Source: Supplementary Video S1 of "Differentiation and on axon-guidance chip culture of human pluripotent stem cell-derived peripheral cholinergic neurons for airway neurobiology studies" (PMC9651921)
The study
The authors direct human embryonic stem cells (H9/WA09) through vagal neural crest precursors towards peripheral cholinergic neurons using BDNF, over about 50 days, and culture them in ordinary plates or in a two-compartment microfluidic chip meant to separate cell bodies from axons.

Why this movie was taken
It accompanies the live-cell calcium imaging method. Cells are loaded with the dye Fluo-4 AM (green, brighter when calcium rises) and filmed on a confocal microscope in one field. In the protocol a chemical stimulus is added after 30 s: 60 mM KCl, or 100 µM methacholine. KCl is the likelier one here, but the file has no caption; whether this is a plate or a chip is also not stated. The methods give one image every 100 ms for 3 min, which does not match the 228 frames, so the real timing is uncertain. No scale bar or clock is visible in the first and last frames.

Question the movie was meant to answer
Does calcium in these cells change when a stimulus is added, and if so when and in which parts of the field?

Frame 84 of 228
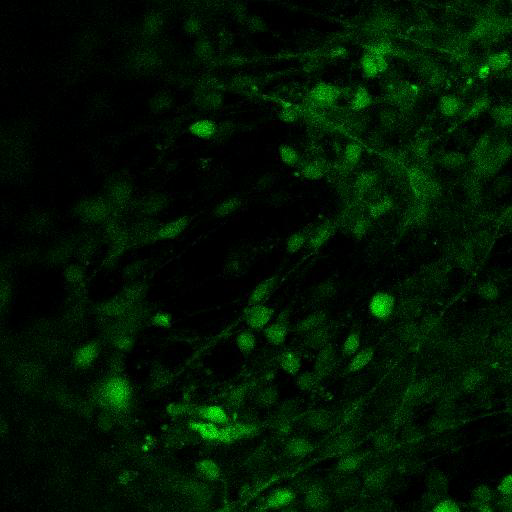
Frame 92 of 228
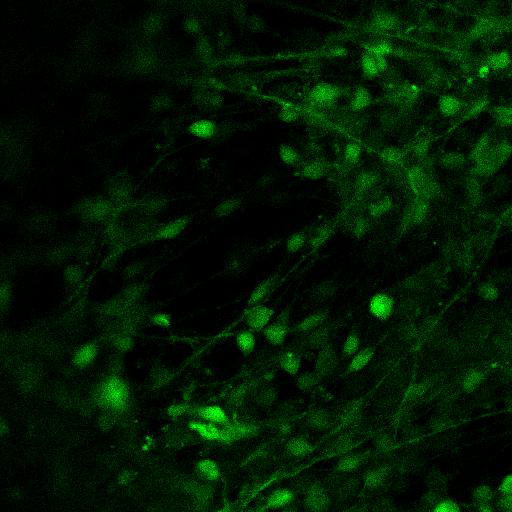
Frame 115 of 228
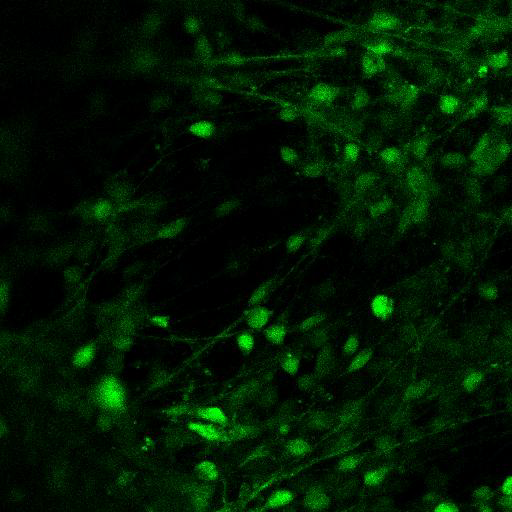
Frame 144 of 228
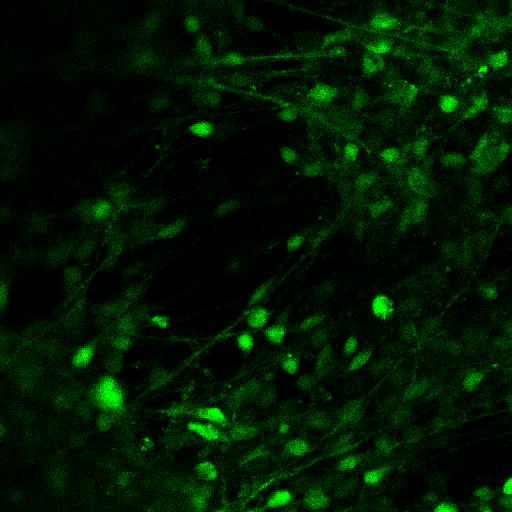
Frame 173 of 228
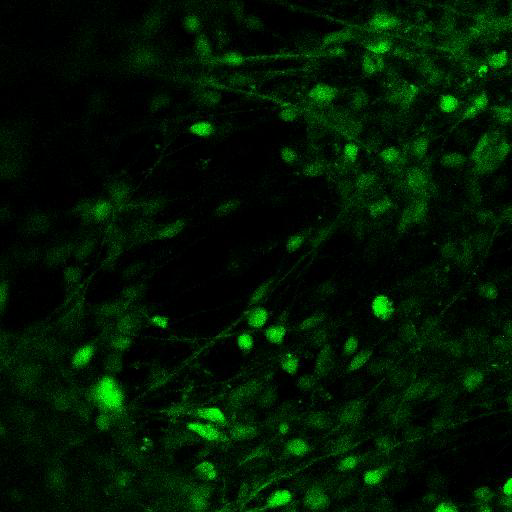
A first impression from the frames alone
Part of the culture deforms smoothly just after the shared calcium rise and does not recover. Seen in frames: within a few frames of the shared Fluo-4 rise, the layer around the bright round soma shifts away from the elongated cluster. It slows by about frame 173 and stays displaced, while cells near the isolated round cell hardly move. Uneven movement rules out simple stage drift, and smooth growth argues against one fluid jolt. Inference: non-neuronal cells in this neural-crest culture may contract when their calcium rises, pulling the sheet toward a fixed attachment. A volume change caused by the added solution, or settling after the addition, is also possible. If this is contraction, the culture contains a mechanically active population that the background does not mention.

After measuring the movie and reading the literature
Part of a nerve culture shifts after stimulation
In one film of human stem-cell-derived nerve cells, part of the cell layer slides slowly and unevenly outward just after calcium rises and does not return, but the film cannot show whether cells contracted, lost water or were moved by the added fluid.

The movement is real, in one independent recording. Fluo-4 starts to rise at about frame 79-81. Until then tissue positions hold to about a tenth of a pixel. Afterwards the blurred soma slides left and down by nearly 7 px, the spindle cell by 4 px and the elongated cluster by about 2 px, while the isolated round cell moves under 1 px. Images brightened without motion give a median of 0.23 px and blurred ones 0.41 px. The pattern is not a rigid shift. Motion crosses threshold 3-10 frames after calcium in most regions measured. The first reader was right about onset, unevenness and lack of recovery. The motion does not end at frame 173, however: it creeps on to the last frame.

The cause is untested. A vehicle control, an osmotic control, an inhibitor and a z-stack would each be needed, and none exists for this film.

Contraction inside the view should draw tissue together somewhere. The divergence map has no grid point below -1% out of 225 and is mostly expansion on the left. A contracting region would have to lie off the edge or be too small to resolve.

I first favoured water loss in concentrated KCl, because cell outlines get smaller: 45 of 50 measurable cells by steepest edge, and 16 of 19 isolated cells by fixed level from frame 95 to the end. The round cell becomes smaller and notched with nearly constant summed light. Checks weakened this. Brightening only the cell centre, as nuclear dye could do, mimics shrinkage strongly. Shrinkage does not track local displacement (rho 0.12, n=50). The blurred soma has done 32% of its shift by frame 95, when only 12% of the area loss has occurred. Fixed-level areas against baseline split evenly, 8 smaller and 8 larger of 19. Hypertonic shrinkage remains a plausible contributor, and the stated protocol would allow a hypertonic addition (inference), but it is not shown to move the layer. Settling or tilting after the addition is about as likely, contraction only slightly less.

Replication is weak. Video 3 is the same file. Neither chip movie shows a comparable shift, which may reflect the different vessel.

All six figures and the supplement text were examined; only Fig 4I-N shows this experiment, as intensity traces. Its time axis fits about 1 frame per second. The nearest opened paper is PMC6305551, tissue drift during swelling in brain slices. What remains new is small: an unexplained shift in one film. Its practical meaning (inference) is that fixed regions of interest on the left of this movie mix calcium with motion.

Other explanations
1. Calcium-driven contraction (mesenchyme, muscle-like cells or the neural tissue), about 27%. For: motion follows the calcium rise by 3-10 frames in most regions, is uneven and does not recover; motion leads apparent shrinkage. Against: the smoothed divergence map has 0 of 225 grid points below -1% and mean +0.8%, so a contracting region must lie off the left edge or be smaller than about 64 px. Authors report mesenchymal markers below neuronal ones; chip somal ACTA2 is low (n=2, not this plate). Loss of soma area could itself be contraction.
2. Fluid addition, thermal or mechanical settling, tilt or lifting of the left layer, about 30%. For: begins at the addition; partly out-of-focus left side; late motion is close to equal expansion in x and y; small reversing shifts on the right and in the round cell. Against: smooth, not a jolt; quadrant focus measures change little after frame 95-115 while motion continues; uniform scaling fits poorly (R2 0.43). Those focus measures are averages and cannot exclude local height change.
3. Swelling in high potassium, about 5%. For: net outward expansion; 8 of 19 cells have larger fixed-level area, which brightening would also give. Against: edge measure.
4. Tracking artefact, about 3%. Against; motion continues after calcium stops rising.

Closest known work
Nearest opened: PMC6305551, brain-slice tissue drifts sideways and upward after oxygen-glucose deprivation as cells swell. Same: uneven tissue drift following an ionic insult. Differs: slice, ischaemia, minutes.
PMC10380586 (opened): hypertonic medium (about 450 mOsm) shrinks dye-loaded corneal cells and raises calcium; no sheet motion in the passages read.
PMC9352931 (opened): hyperosmolar fluid in 10.5 mM potassium shrinks astrocytes and neurons; potassium alone swells astrocytes.
PMC6449838 (opened): human neural-crest-derived smooth muscle loses cell area 30 min after endothelin; supports contraction; deliberate muscle differentiation.
PMC12876838 (opened): calcium activity raises traction in mouse enteric neural crest cells; supports contraction; migrating progenitors, not KCl.
PMC7711227 (opened): review of KCl depolarisation, osmotic effects at high KCl.
PMC5754453 (opened): motion and Fluo-4 together in heart cells; method.
Left as new: only that such a shift follows KCl in one human stem-cell-derived autonomic culture film; I found no report of it in 10 title-and-abstract searches.

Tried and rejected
Rigid drift: affine R2 0.43. Brightening or defocus as the source of the large shift: median 0.23 and 0.41 px. Spliced or repeated frames: none; frame 225 has a one-frame brightness blip. In-field converging zone: not found. Video 3 as replicate: identical. Osmotic shrinkage as a demonstrated cause: my earlier 55% is withdrawn. Centre-only brightening fakes the edge measure, fixed-level areas split 8 down and 8 up of 19, shrinkage is unrelated to local motion, and motion leads it. Smooth brightening, soma scaling x1.6, refocus and blur did not fake it (medians 0.96, 1.00, 1.00, 0.95). Video 4 soma area by edge: 0.93 at frame 300 (CI 0.78-1.00, 25 cells), inconclusive; the fixed-level test on Video 4 gave no usable cell.

